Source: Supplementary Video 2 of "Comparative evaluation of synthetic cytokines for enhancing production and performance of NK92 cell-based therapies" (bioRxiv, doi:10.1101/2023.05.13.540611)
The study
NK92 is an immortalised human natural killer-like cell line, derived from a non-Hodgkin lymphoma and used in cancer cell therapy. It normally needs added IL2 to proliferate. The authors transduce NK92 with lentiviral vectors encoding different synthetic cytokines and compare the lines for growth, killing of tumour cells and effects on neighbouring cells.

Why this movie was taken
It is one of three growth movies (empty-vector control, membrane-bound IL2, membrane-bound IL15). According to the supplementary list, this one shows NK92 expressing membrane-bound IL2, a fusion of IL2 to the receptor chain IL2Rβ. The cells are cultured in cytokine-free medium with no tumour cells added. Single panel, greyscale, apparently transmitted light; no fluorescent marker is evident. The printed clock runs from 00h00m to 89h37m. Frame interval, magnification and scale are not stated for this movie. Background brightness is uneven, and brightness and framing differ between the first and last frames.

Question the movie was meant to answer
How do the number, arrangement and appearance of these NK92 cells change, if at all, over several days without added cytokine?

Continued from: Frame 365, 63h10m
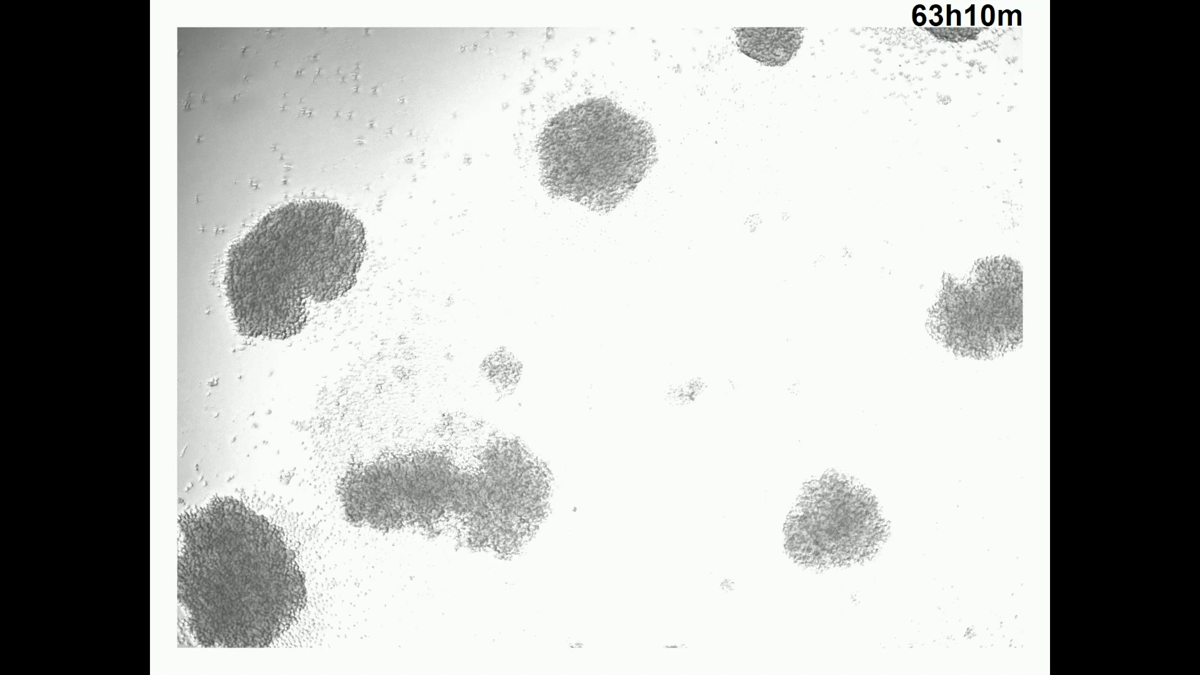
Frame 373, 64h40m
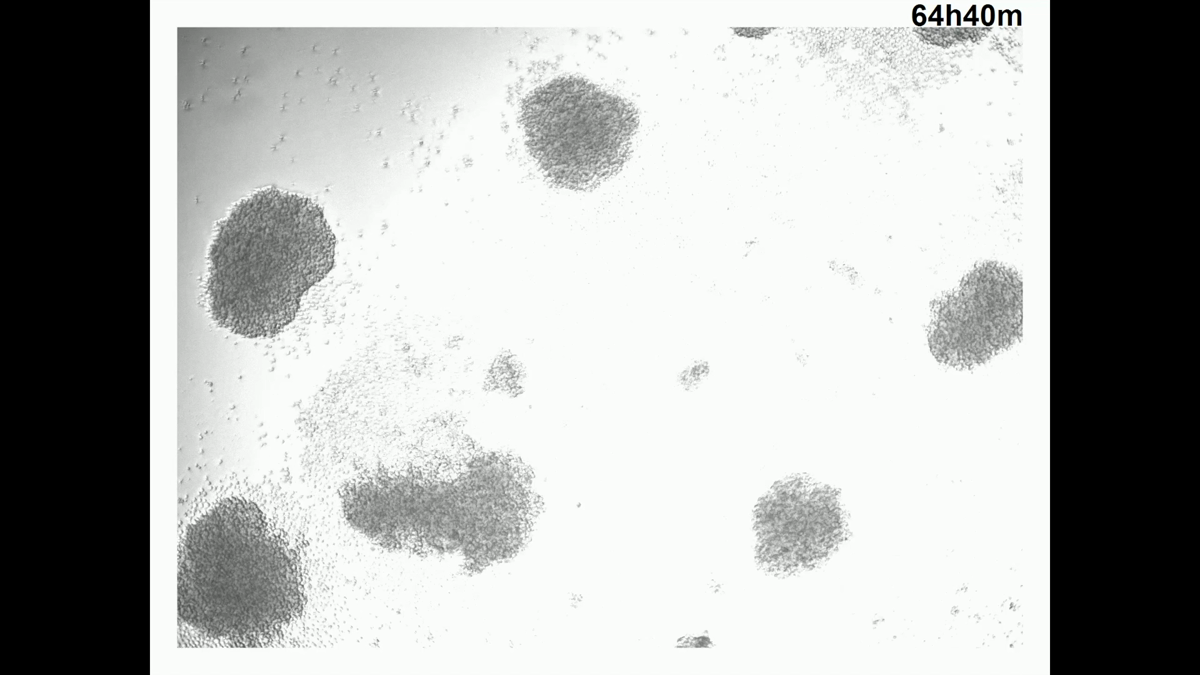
The NK92 population keeps separating into compact aggregates and loose carpets of unattached cells. The left body's notch was sharpest at 63h40m, then filled over the next hour to leave a nearly oval mass, and the far-right aggregate lost its notch too. Both fit cells moving into the concavity while adhesion and cortical tension reduce exposed edge.

Loose cells also became more extensive. The field above the lower bar persisted and now meets its edge, the halo around the lower-left aggregate broadened, and a new field appeared at the upper margin, between the aggregates there. Expansion in several places while other aggregates stay clean-edged makes a global focus shift less likely. The field above the bar stayed nearly in place as neighbouring aggregates shifted, so its cells probably rest on the well floor, shed or left behind by the aggregates.

Without labels, shed live cells, daughter cells and dying cells cannot be told apart, so growth under tethered IL2 remains unproven here.

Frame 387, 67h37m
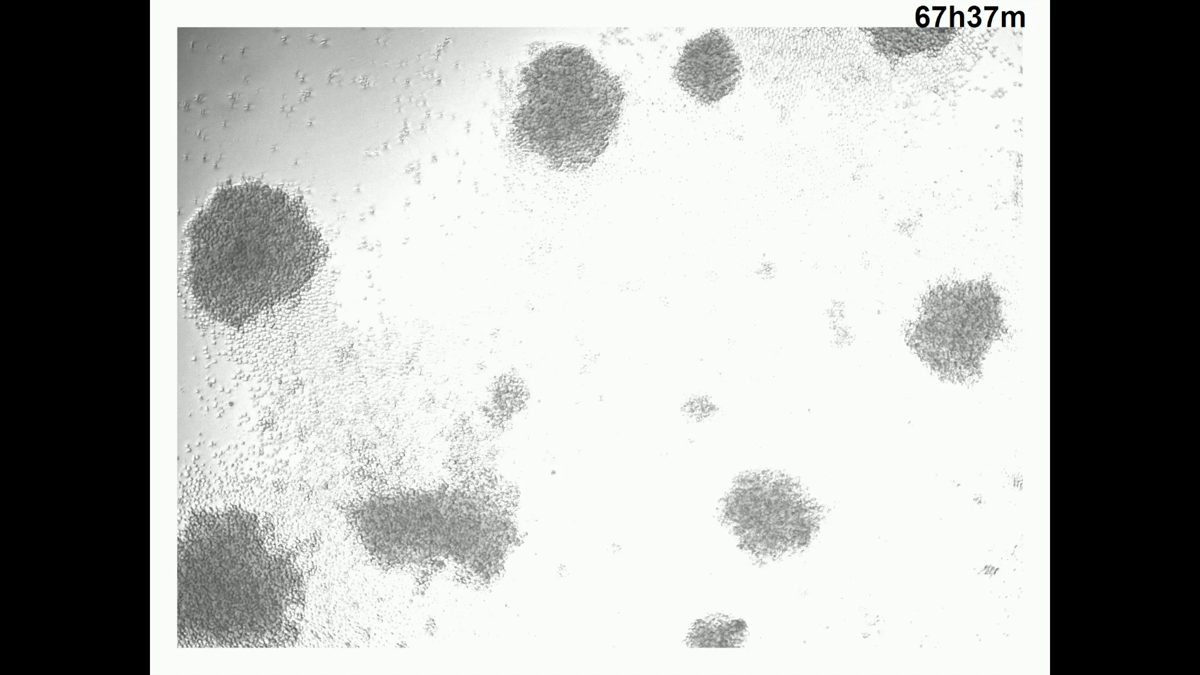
The NK92 aggregates now feed a shared carpet of loose cells. The left body filled its notch by about 65h40m and became round, but from 66h10m a skirt of single cells spread from its lower edge, and by 67h37m this had joined the field above the bar and the halo of the lower-left aggregate. The bar meanwhile lost much of its right lobe and frayed along its upper side, so part of the carpet probably came from it. Weakly held surface cells likely detach and settle or crawl onto the well floor.

The covered area grew by more than a quarter in three hours, far faster than cells that double in just under 30 hours (PMC12191011) could divide, so spreading or arrival must account for most of it. Where the carpet is best resolved, its cells are mostly rounded and similar in size, which favours intact cells over debris, though not necessarily living ones. The left body did not visibly shrink as its skirt grew, though hidden depth or cells arriving from the neighbouring carpet could hide its losses.

A carpet by itself is not evidence for tethered IL2: by this hour the empty-vector line has a wide one too. What differs is that its aggregates have dwindled to small clumps, whereas large cohesive ones persist here.

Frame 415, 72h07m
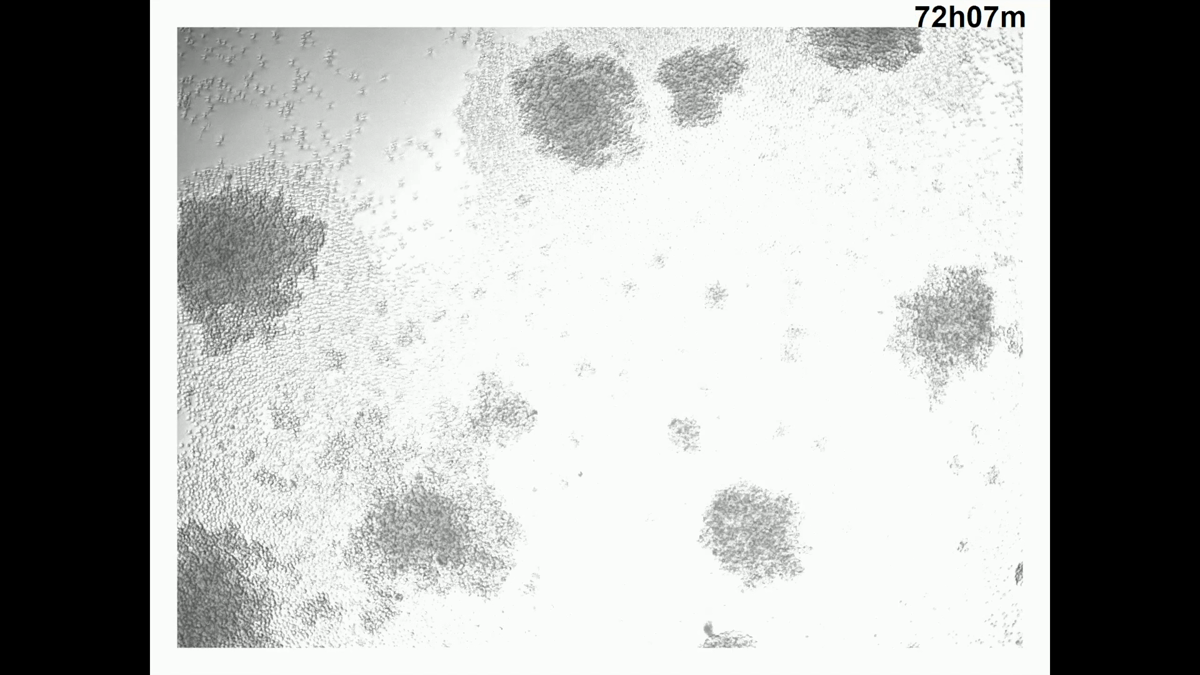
The NK92 population is shifting from deep aggregates toward a nearly continuous layer on the well floor. The bar is the clearest source: its right lobe loosened first, then its margins, leaving a small dense core in a wide halo by 72 hours. Surface cells probably lose their grip on neighbours and settle or crawl outward. Between the left body and the lower-left aggregate, scattered cells gave way to a close-packed sheet, mostly by about 69 hours, with the last bare patch closing more slowly. The left body lost its round outline as the skirt spread around it, and a carpet also widened beside the large upper aggregate.

The sheet's cells are rounded, similar in size and tightly packed, with few obvious fragments, so mass death is unlikely. The covered area rose by about a quarter in four and a half hours, too fast for division alone, so flattening of deep clumps must supply most of it. The upper aggregate kept its area as its carpet widened, which leaves room for division to add cells. Over the same hours the empty-vector line lost covered area, so its cells were not replacing losses. That contrast favours survival, and possibly division, under tethered IL2, although drift carries cells across the view's edge and no divisions are resolved.

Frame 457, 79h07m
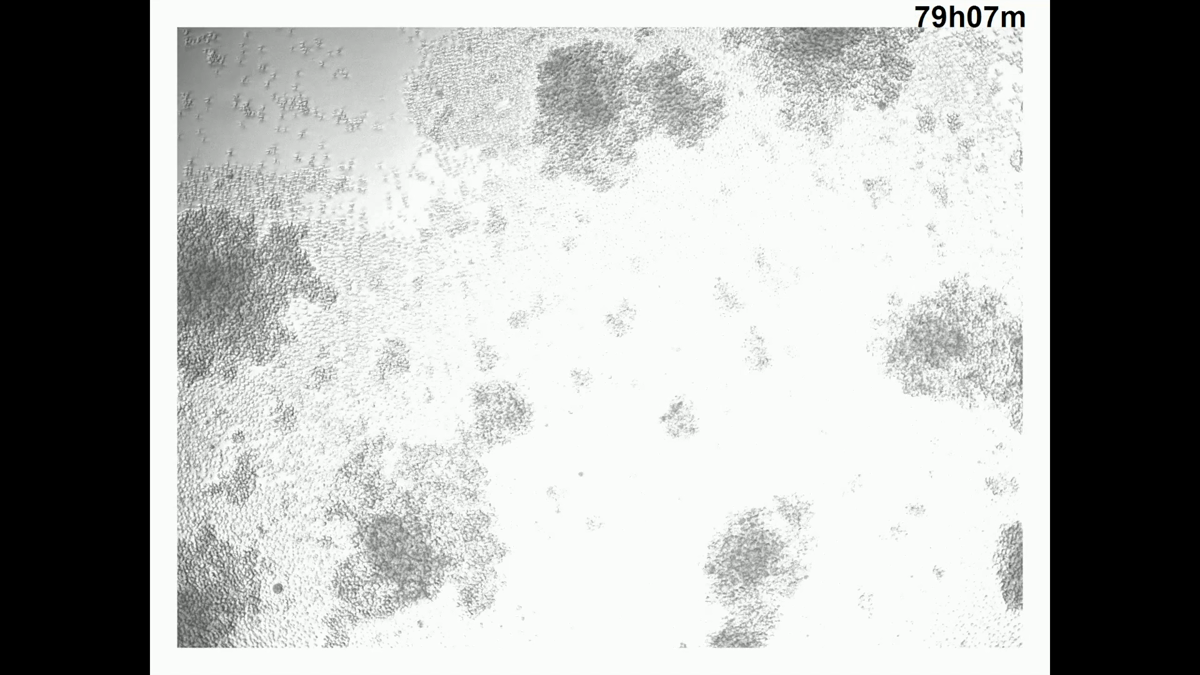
The NK92 population keeps spreading onto the well floor, but adhesion still gathers cells into clumps, so flattening is not uniform. The former bar's dense core shrank as its halo broadened into a lobed skirt, which fits deep cells moving outward more than new growth. The lower-right aggregate loosened similarly and met another entering from below. Elsewhere cohesion won: the upper pair drew together and was bridged by about 77 hours, and the small cluster beside the former bar lost its strand to the skirt and rounded up. Small clumps also persist in the sheet, probably where cells cling together or pile up.

Beside the large upper aggregate, the carpet advanced into open floor without the aggregate visibly shrinking. In the empty-vector line the carpet's edge draws back over these hours and the aggregates have almost gone. That strengthens the case for survival and division under tethered IL2, although hidden depth and drift remain alternatives. Scattered singles in the best-exposed corner did not clearly multiply, so expansion is not evident everywhere. The resolved sheet cells still look rounded and intact, against mass death by 79 hours.

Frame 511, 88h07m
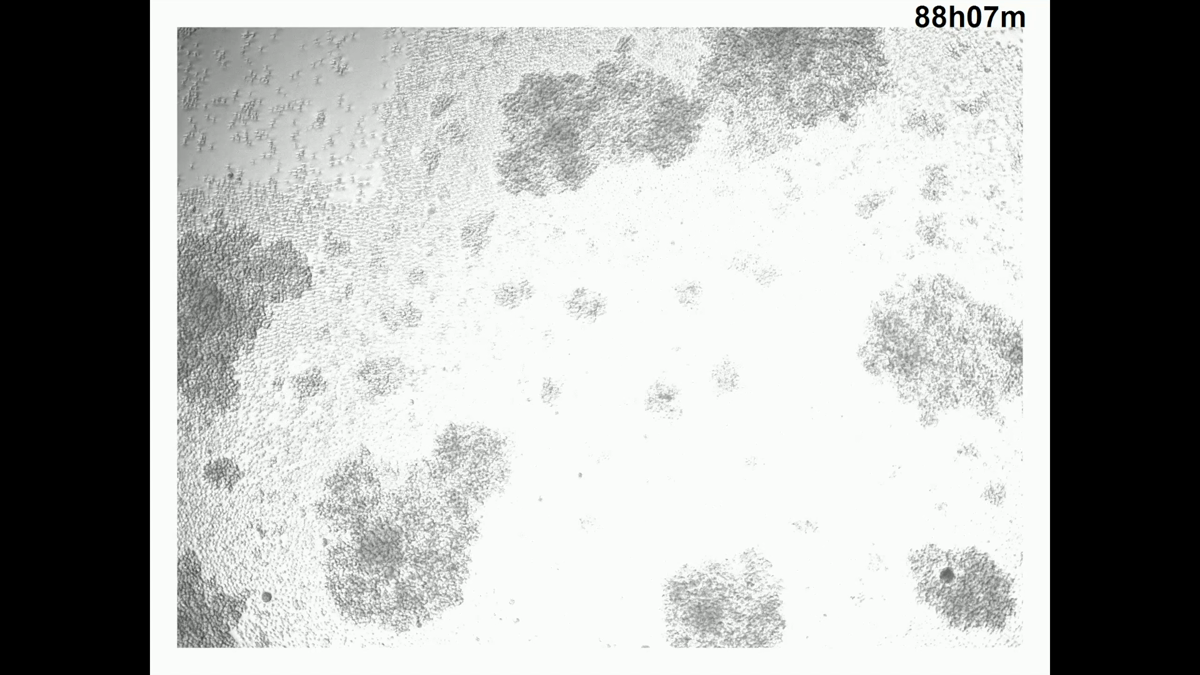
The NK92 cells are evening out their remaining deep aggregates without dissolving them: dense cores fade while the surrounding skirts stay cohesive. In the former bar, the core shrank and the ragged halo became a more uniform, smoother-edged mass. The small neighbouring cluster touched it by about 82 hours and then fused as a lobe, so its earlier separation was temporary. The lower-right aggregate merged with the one below, the upper pair's bridge broadened, and the far-right core thinned. Probably cells move from deep layers into the margins while adhesion limits their escape.

Not every group flattens: a dense aggregate entering from the right stayed compact, and a loose clump in the sheet drew into a tight ball.

The sheet filled most of the sparse patch beside the exposed corner, where its cells remain rounded and close-packed. In that corner the loose cells fell to about 20 near 82 hours and then rose to about 50 within five hours, a swing too quick for division, so cells are arriving and leaving. They change position every half hour, whereas the few singles left in the same corner of the empty-vector movie stay fixed. This supports living, mobile cells at 88 hours and is compatible with division under tethered IL2, but redistribution accounts for the local gain.

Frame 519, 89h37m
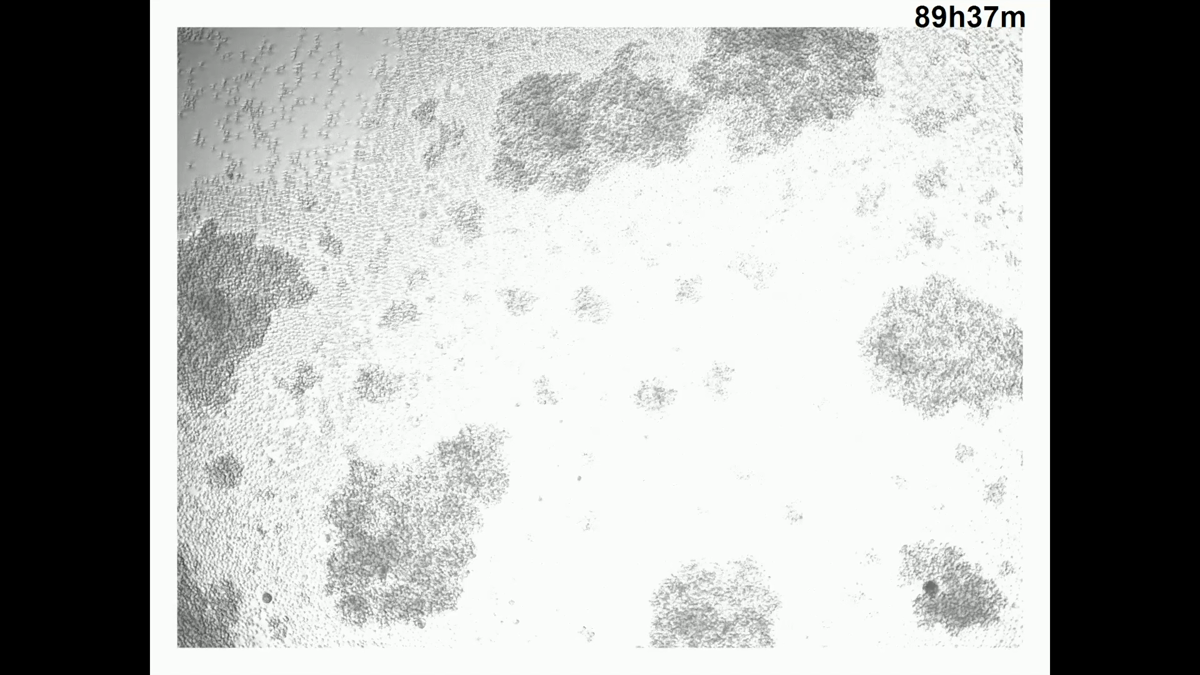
The NK92 aggregates keep levelling as cells probably move out of deep layers into thinner, cohesive margins. The former bar's dense core largely dispersed within an hour while its notched upper edge partly filled, and the core of the aggregate at the lower edge faded too. Levelling is still not uniform: the left body kept a dense, sharp margin, while the compact lower-right aggregate opened a notch between 89h07m and 89h37m and loosened on one side, probably where contacts gave way.

The sheet stays close-packed with rounded cells, and the sparse corner shows no clear increase in singles, so 90 minutes adds no direct evidence of division.

As the movie ends, the dispersed starting cells have become broad aggregates and an extensive sheet without visible mass death. The empty-vector line ends very differently: its covered area peaked near 52 hours and then roughly halved, leaving a thin sheet with small clumps, while here the covered area rose to about half the view. That contrast supports survival and net expansion with tethered IL2. It matches other work in which NK92 carrying a different membrane-tethered IL2 grew about 32-fold in 16 days without added IL2 while the parental cells did not survive (PMC10086201). Hidden depth, overexposure and drift still prevent a count, and there is one field per line.

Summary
NK92 cells normally depend on IL2 signalling through IL2Rβ and γc. Here IL2 fused to IL2Rβ should keep JAK-STAT5 signalling on without added cytokine, though the movie shows cell behaviour, not signalling. Dispersed singles and small clumps at 00h00m gathered into compact aggregates by 06h00m, too fast for division, and into fewer, larger ones by 19h15m. From about 25 to 61 hours these fused, opened into loops (49h10m), split and rejoined, and their gaps closed again (61h10m). Probably motile cells pulled on weak, renewable homotypic contacts, with some help from fluid flow. From about 63 hours, loose cells spread around several aggregates and joined into a carpet by 67h37m. By 72 hours close-packed cells covered much of the floor on one side, and dense cores such as the former bar's then levelled into broad, cohesive margins. By 89h37m broad aggregates and an extensive sheet of rounded, mostly intact-looking cells remained, with no visible mass death.

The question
The movie answers this largely when set beside the empty-vector movie. Arrangement changes clearly: dispersed cells (00h00m) become compact aggregates (06h00m to 61h10m), then aggregates plus a spreading sheet (67h37m to 89h37m). Appearance changes little where cells are resolved: they stay rounded and similar in size. Number very probably rises: covered area grew from about 10% of the view at 19h15m to about 50% at the end, and large aggregates persisted. Some steps, such as 64h40m to 72h07m, were too fast for division, so spreading supplied part of this. The empty-vector cells also aggregated by 06h00m and also made a carpet, so neither shows tethered IL2 at work. Their covered area, however, peaked near 52 hours and roughly halved by the end, and their aggregates dwindled to small clumps. This supports survival and net growth from tethered IL2, as reported for another membrane-tethered IL2 in NK92 (PMC10086201). No divisions are resolved, each line has one field, starting cover may differ, and depth, overexposure and drift prevent a count.

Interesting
First, cohesion gave way to spreading at about 63 to 72 hours. In the empty-vector line a carpet was already forming by about 31 hours, so tethered IL2 may delay the switch, perhaps by sustaining homotypic adhesion; crowding or seeding density could also set its time. I am confident of the switch and its order, not its cause. LFA-1 and ICAM-1 staining over time, blocking antibodies, adding IL2 to control cells and matched seeding would test it.

Second, aggregates split and rejoined within hours, and pale centres refilled, which suggests active rearrangement and argues against dead cores. I am fairly confident cells contribute, less sure how much flow does. Tracking sparsely labelled cells with fluorescent beads, plus myosin or actin inhibitors, would separate the two, and a viability dye would check the cores.

Third, many small, separate clumps dot the sheet and the floor between large aggregates at 89h37m. They could be clonal families growing in place or cells regathering. Similar clumps dot the shrinking empty-vector sheet, so they need no growth and regathering or leftovers look likelier; my confidence is low. Mixing cells of two colours would distinguish them, since clones should be single-coloured; EdU would show whether they are dividing.

